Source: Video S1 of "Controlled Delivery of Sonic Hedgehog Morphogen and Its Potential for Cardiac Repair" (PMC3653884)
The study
The authors load the morphogen Sonic hedgehog (Shh) into a coacervate (droplets of heparin and a synthetic polycation) and test in culture how free or coacervate-delivered Shh affects rat cardiac fibroblasts and cardiomyocytes.

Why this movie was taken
It is the control without hydrogen peroxide in an oxidative stress and apoptosis assay. Primary cardiomyocytes from 1-2 day old Sprague-Dawley rat pups were plated on fibronectin in 24-well plates, with BrdU to inhibit proliferation of any remaining fibroblasts; a few fibroblasts may be present. Cells were cultured 2 days before the 48 h pre-treatment stage and 2 h peroxide stage given to other groups. These cells received neither growth factor nor peroxide. The movie was taken in the well centre just before harvest for a caspase-3 assay. It is a single greyscale panel by standard transmitted light microscopy (inverted microscope), with no fluorescent marker. Frame interval, duration and scale are not stated; no clock or scale bar is visible. Many frames are repeats (61 frames, about 24 distinct).

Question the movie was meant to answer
What contractile activity, if any, do the control cells show at the assay endpoint, and what are its rate, regularity and extent across the field?

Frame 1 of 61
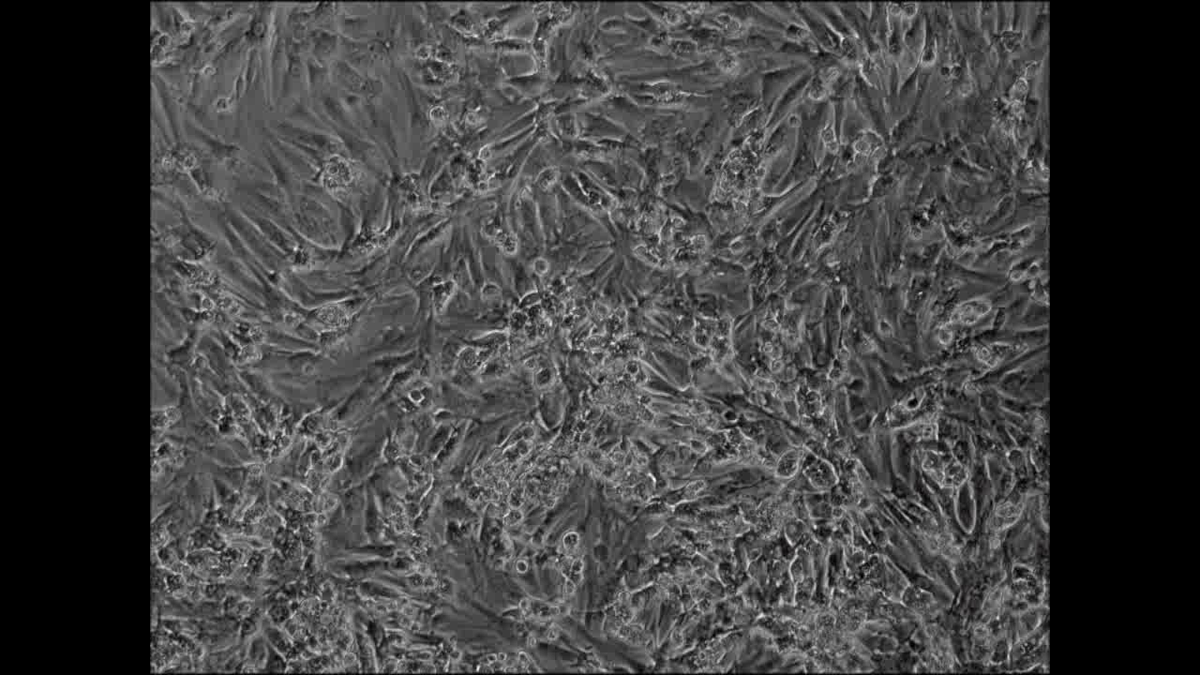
Neonatal rat cardiomyocytes have spread and joined into a nearly confluent sheet on fibronectin, the substrate their integrins grip when sarcomeres shorten. In such cultures generally, a few spontaneously depolarising cells set the pace; the action potential opens L-type calcium channels, calcium triggers further release from the sarcoplasmic reticulum, and myofilaments shorten until calcium is pumped away. Gap junctions pass the excitation on, so a well-coupled sheet beats together, while gaps in coupling leave patches with separate rhythms.

Here elongated and polygonal cells lie closely packed, in locally aligned bundles that change direction across the field. Thicker, granular clusters, densest in the lower half, are probably heaped myocytes with some debris, and the smooth, thin areas between them are probably very flat cells, perhaps including residual fibroblasts; without a marker, identity stays uncertain. Scattered rounded, bright-edged cells could be loosely attached, dying or dead, but shape alone does not show caspase-3 activation.

The sheet remains largely attached and spread, as expected without peroxide. One still cannot distinguish contraction from rest, so the coming frames must show whether cells shorten and recoil, how regularly, and whether distant regions move together. Absolute rate cannot be obtained without a time base.

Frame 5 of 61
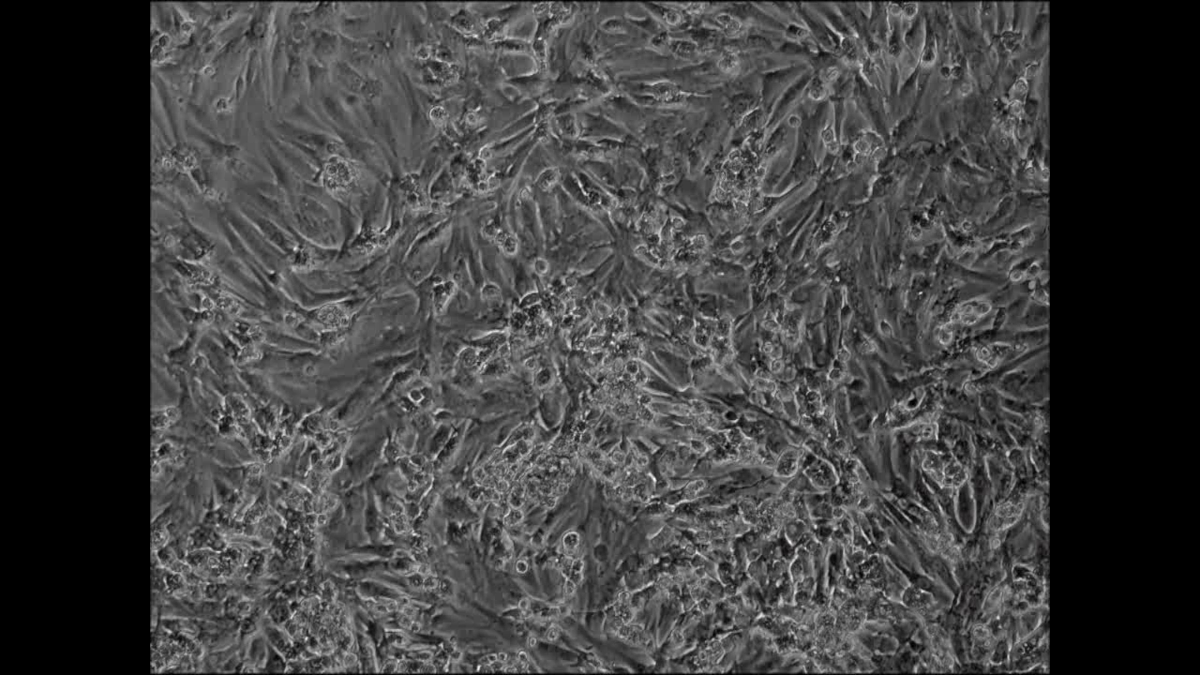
The myocyte sheet is moving across much of its extent, most probably relaxing from a contraction already under way at frame 1. The shifts are a small fraction of a cell width, so they are hard to see by eye, but they differ in direction from place to place, which excludes simple drift. The two large oval cells of a pair move apart by about 3%, and the dark-centred cell on the spindle bundle beside them moves back toward the pair. At the same time a fan of spindles farther beyond the pair and the border of a large flat cell on the opposite side of the field slide along their own axes.

During relaxation in general, SERCA returns calcium to the sarcoplasmic reticulum and the sodium-calcium exchanger removes more; troponin-tropomyosin then blocks cross-bridges and the stretched cell contacts and fibronectin attachments pull the cells back to length. Landmarks this far apart moving in the same few frames suggest shared excitation, probably through gap junctions. Early images are coarsely compressed, so single texture changes mean little; the matching shifts of many landmarks are the better evidence. No cell visibly rounds up or detaches.

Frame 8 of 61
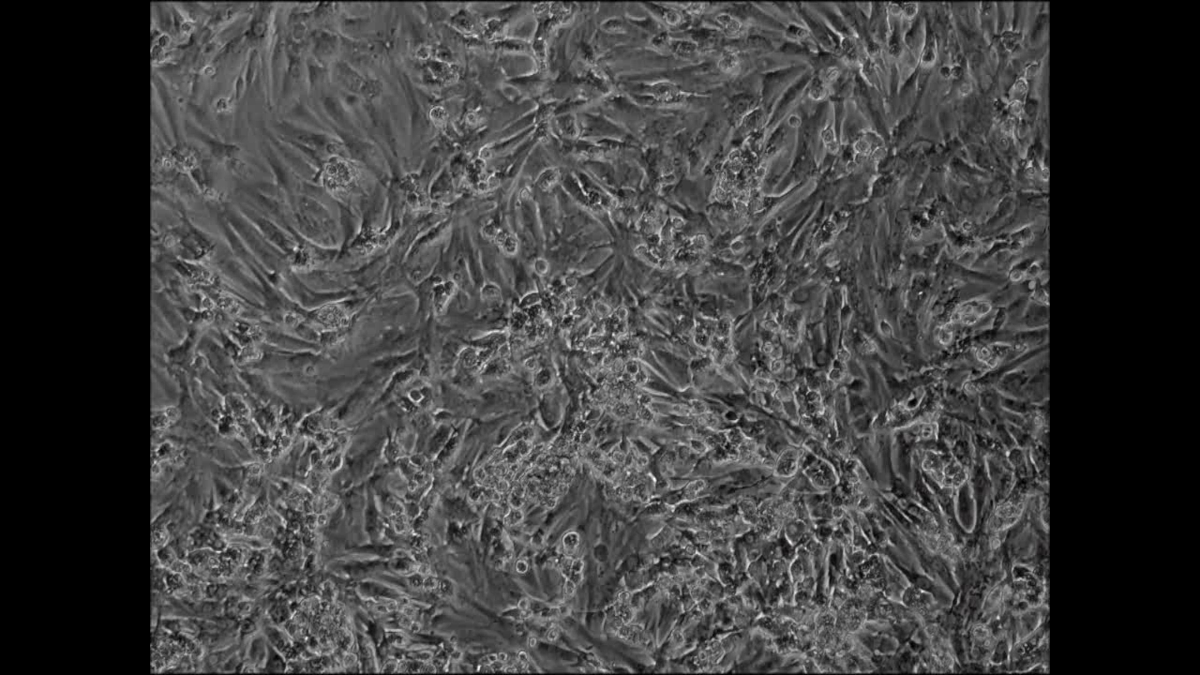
The myocytes go on lengthening, but more slowly, as the sheet nears its resting shape. The oval cells, the dark-centred cell on the spindle bundle and the fan of spindles all continue along the paths they took before, covering about a quarter of the full excursion since frame 1 and leaving only about an eighth of it still to recover. This slowing is what elastic recoil would produce as cytosolic calcium falls and the last cross-bridges detach, so it supports the reading of frame 5 as relaxation.

The widely separated patches slow together, so they seem to belong to one beat and not to several independent foci. The thin, flat areas beside the granular clusters move less than their neighbours; they may be fibroblasts carried passively, or flat myocytes with few myofibrils. The shift is well below a cell width throughout, as expected when fibronectin and neighbouring cells hold the myocytes almost at constant length.

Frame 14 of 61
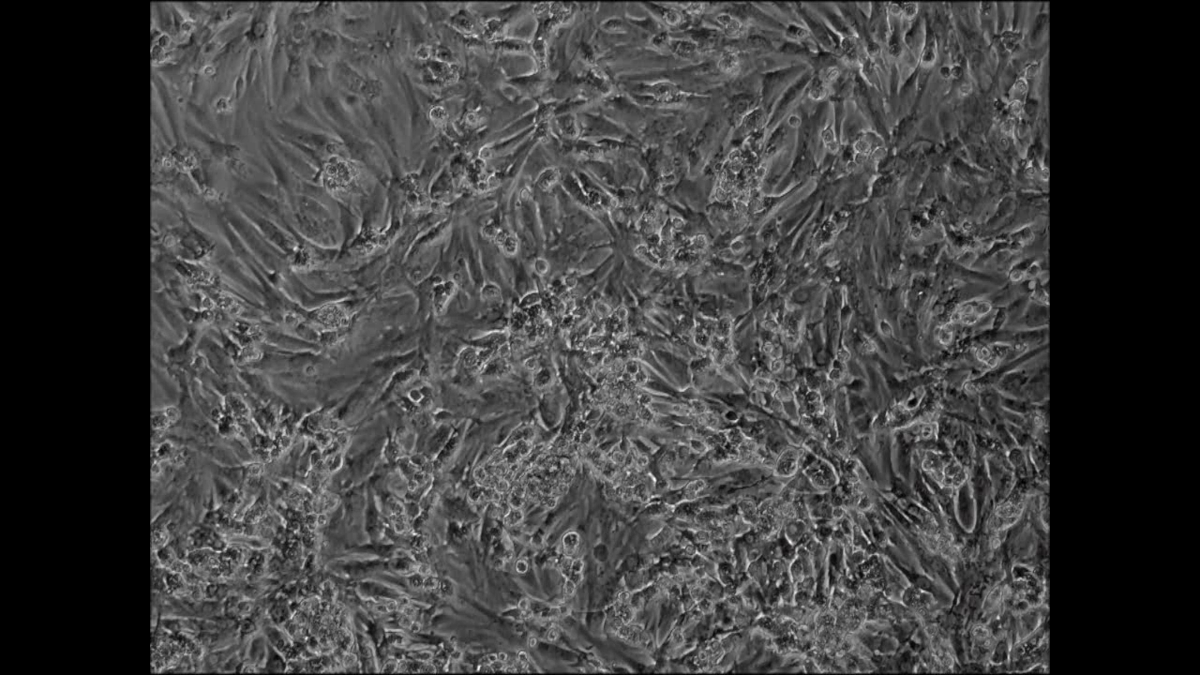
The myocyte sheet settles to rest. The last small recoil is completed by about frame 11, and by frame 14 the oval pair, the dark-centred cell, the fan of spindles and the margins of the granular clusters are no longer moving. The relaxation seen since the start has therefore ended across the whole visible field, with no patch left in a shortened state.

This is probably diastole: calcium is back in the stores, thin filaments are switched off, and cell length is set by passive tension between neighbours and the fibronectin attachments. The small differences in granular texture that remain have no shared direction and pull on nothing, so they are best taken as image variation. The cells remain spread and attached, so relaxation is not loss of grip.

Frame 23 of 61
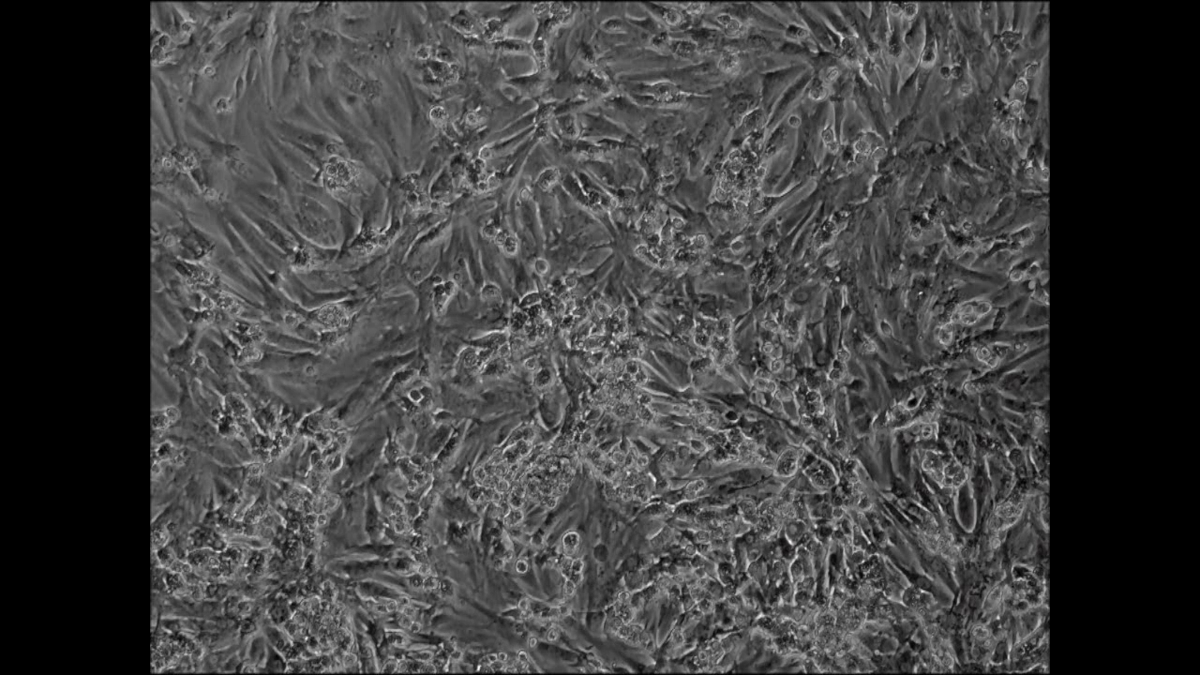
The myocyte sheet stays at its resting length throughout this interval. Spacing within the oval pair, between the pair and the dark-centred cell, and along the fan of spindles is unchanged to well under a tenth of the excursion they made while relaxing, and no patch moves separately from the rest.

A sustained rest after a complete relaxation is what a beating sheet does between action potentials, while its leading cells drift slowly back toward threshold. No patch twitches on its own, so these frames give no sign of an independent focus within the field. Stillness here is therefore probably a diastolic pause; the length of this pause, more than that of the contraction, usually sets the beating rate. Calcium or voltage changes too small to move the cells would not be visible.

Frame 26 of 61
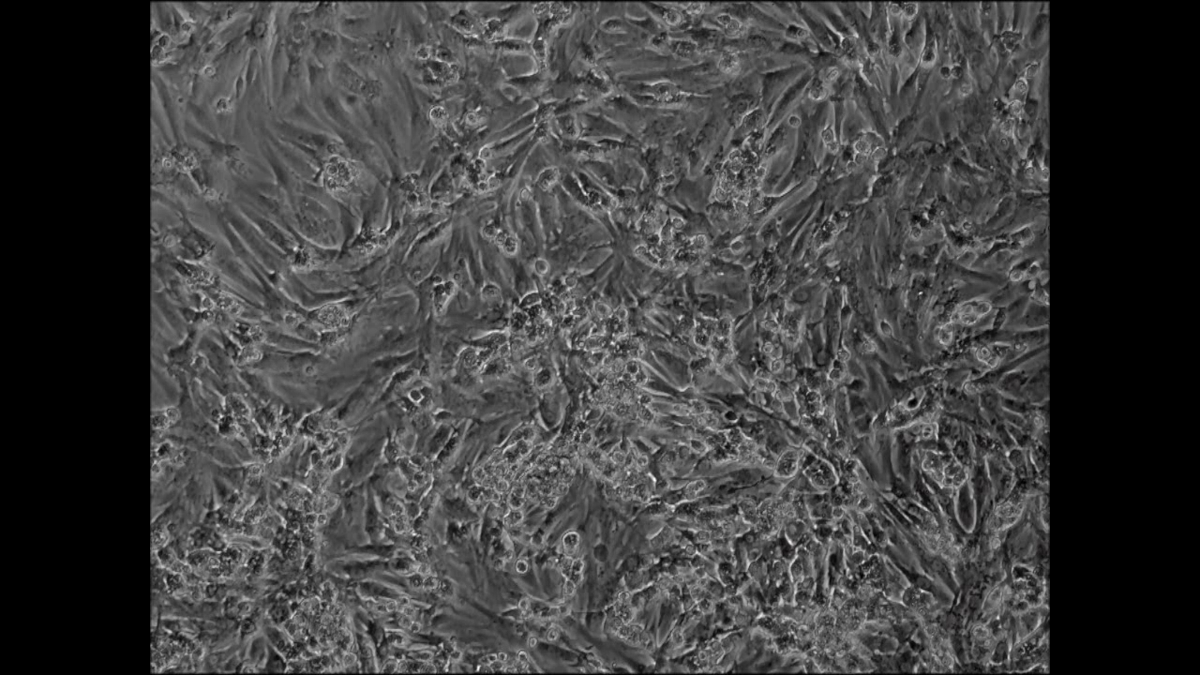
The myocytes contract: after the rest that lasted through frame 23, a new beat has begun by frame 26. One oval cell is drawn toward its partner by nearly 2% of their spacing, while the dark-centred cell is pulled the other way, toward the granular cluster, so that the length between it and the oval pair is stretched by about 1.5%. The fan of spindles beyond the pair and the large flat cell's border on the opposite side of the field shift in the same step. These are the paths followed during the earlier relaxation, now run in reverse.

The suddenness fits an action potential that opens L-type channels and releases stored calcium nearly at once in many cells. Because the sheet is anchored at every side, cells that pull harder shorten at the expense of weaker or passive neighbours, so shortening and stretch lie side by side. The densely clustered part of the culture is already well displaced, whereas the sparser part farthest from it has barely moved. The excitation may have started nearer the clusters and be spreading outward, although a camera reading out its image line by line could give the same gradient.

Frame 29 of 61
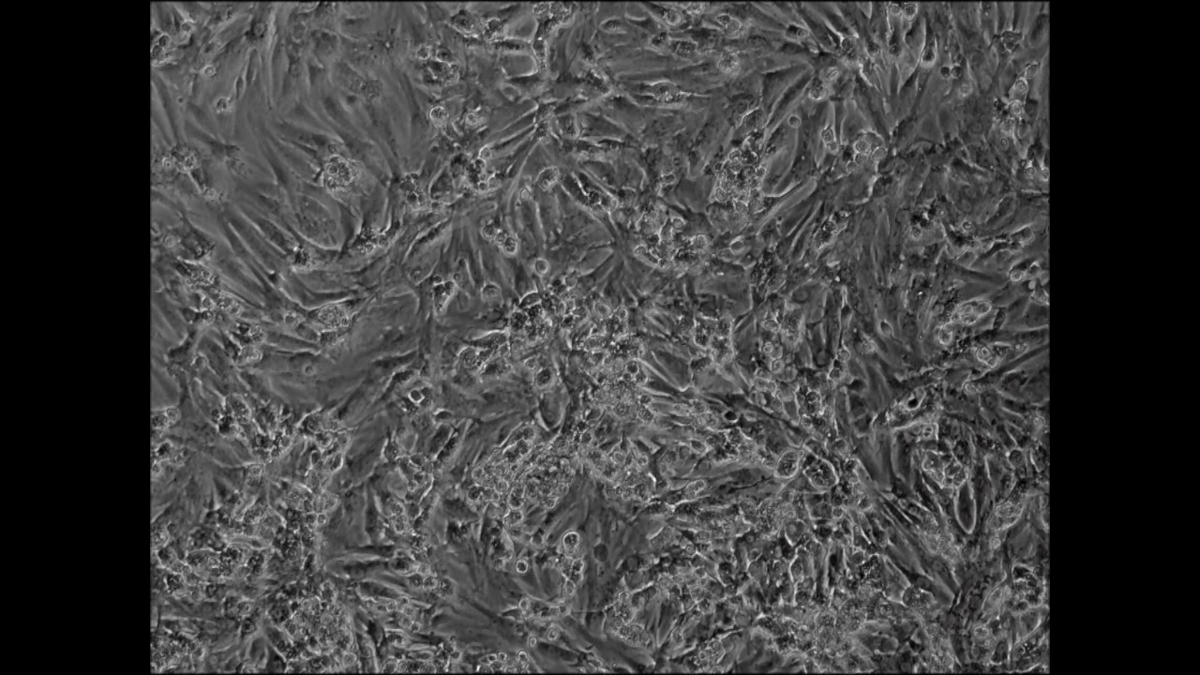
The myocytes shorten further, and the contraction now involves most of the sheet. The oval pair draws closer by about another 1%, the dark-centred cell is pulled farther from it, and the fan of spindles nearly doubles its shift. About three-fifths of the field has moved measurably from rest, along local cell axes that point in different directions.

The sparser part of the sheet, which lagged at frame 26, has largely caught up. Such a short delay fits excitation passing from cell to cell through gap junctions, with the whole visible field captured by one beat, though the camera's readout remains an alternative explanation. Local patches compress by a few per cent while their neighbours stretch by about as much, so the anchored sheet changes little in total area: its cells work largely against one another and their fibronectin attachments. Some thin flat cells barely move and may be fibroblasts or weakly contractile myocytes.

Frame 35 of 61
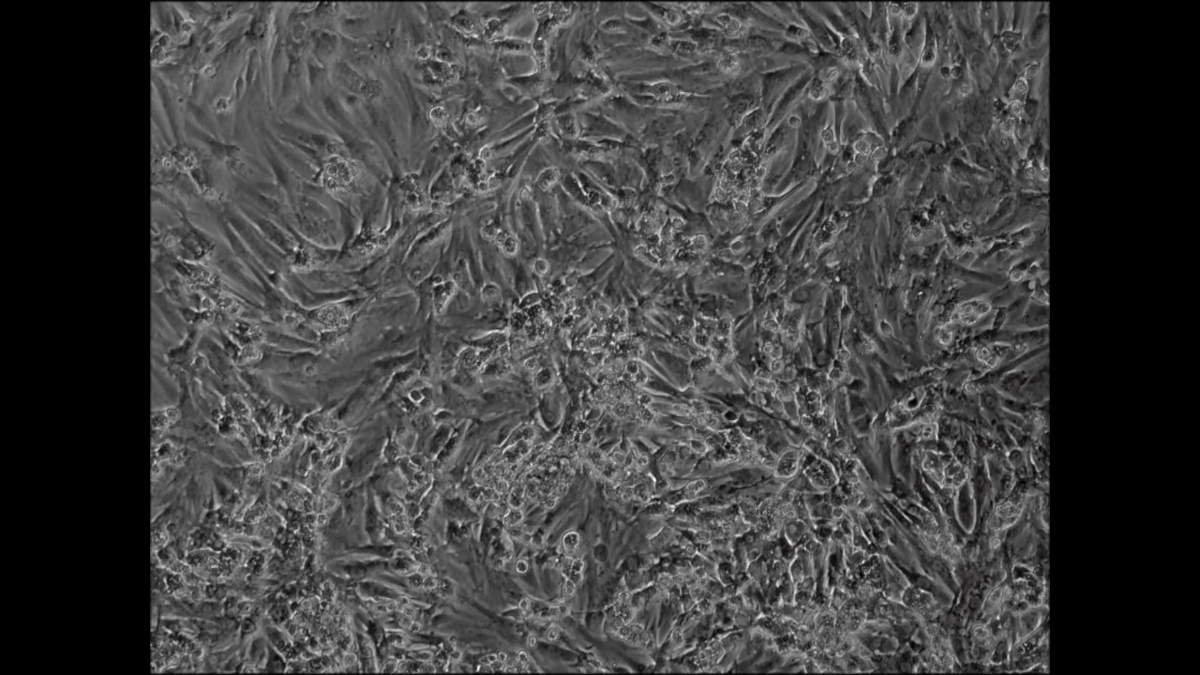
The myocyte sheet passes the peak of its contraction and begins to relax. Displacement rises only slightly more, is greatest around frame 32, and has fallen by about a quarter at frame 35: the oval cells start to separate again and the dark-centred cell begins to move back toward them. At the peak the oval pair stood nearly 3% closer than at rest, and the fan of spindles and the large flat cell's border had each moved by a small fraction of a cell width.

The broad peak fits the usual balance in which calcium uptake overtakes release while many cross-bridges are still attached, so force holds briefly and then declines. Widely spaced patches reach the peak at nearly the same time, which supports one coordinated beat over independent twitches. The motion is small probably because rigid culture plastic, fibronectin and neighbouring cells leave little room to shorten; it does not by itself mean that the force is low.

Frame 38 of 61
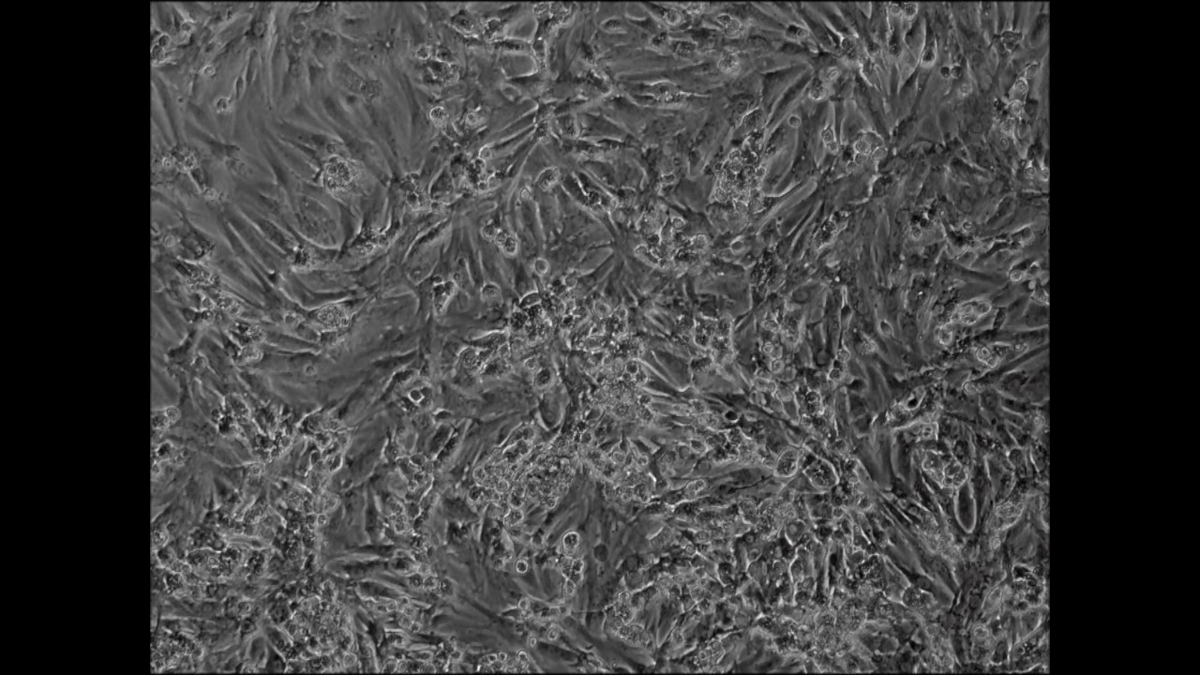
The myocytes relax quickly. Nearly half of the full excursion is recovered in this interval, leaving about a quarter of it: the oval pair returns almost to its resting spacing, the dark-centred cell moves back toward the pair and the fan of spindles slides back along its axis.

This is the fast phase of recoil, when falling calcium lets cross-bridges detach and the stretched neighbours and attachments pull the cells back out. The densely clustered part is slightly ahead and the sparser part slightly behind, the same order in which they began to shorten, so each region seems to run through a similar contraction at a small offset; camera readout could again contribute. The landmarks retrace their outward paths, so the sheet deforms elastically, with no sign of cells tearing loose or rounding.

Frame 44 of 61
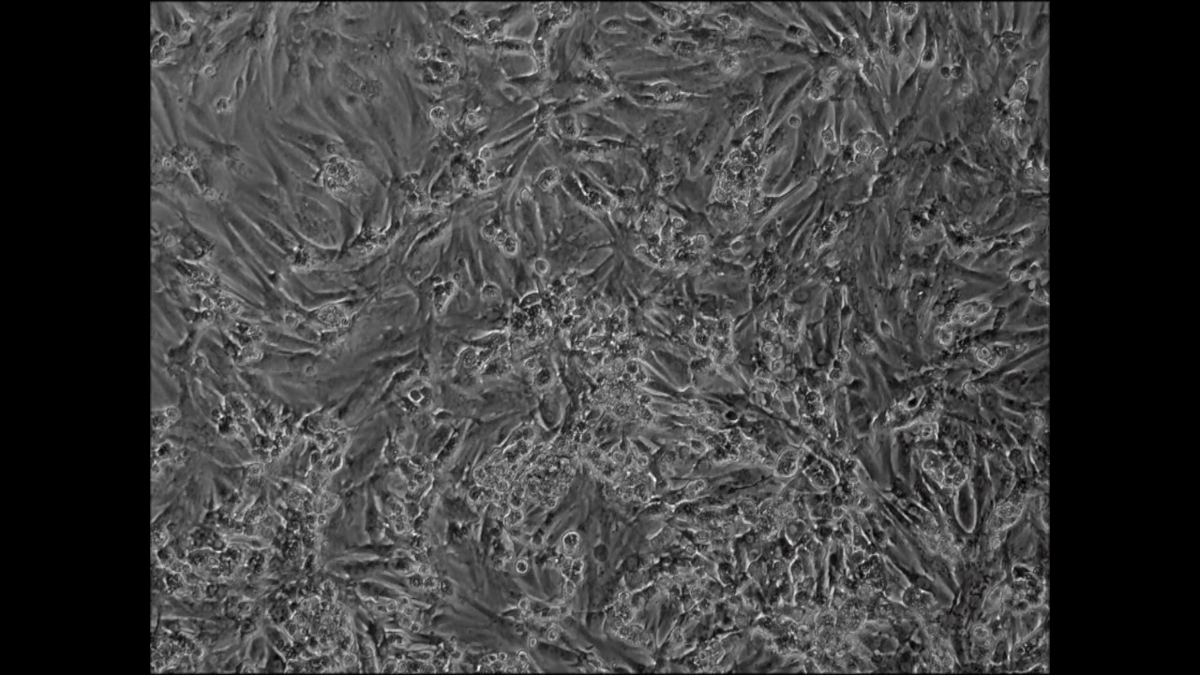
The myocyte sheet completes its relaxation and returns to rest, closing one full beat. The remaining quarter of the excursion fades slowly, and by frame 44 the oval pair, the dark-centred cell and the fan of spindles are back within a few per cent of the excursion from where they stood at frame 23.

From the first movement between frames 23 and 26 to this rest, the contraction took about 20 frames of the file, with the sheet more than half contracted for about 10 of them. Shortening was quicker than the long tail of relaxation, as is usual in heart muscle, where calcium is released faster than it is pumped away. The return to the same length argues against contracture, the lasting shortening that calcium overload or ATP depletion can cause, and suggests that these cells still clear calcium between beats. The packed cells beneath the oval pair moved and returned with the rest of the sheet, so they show no separate rhythm.

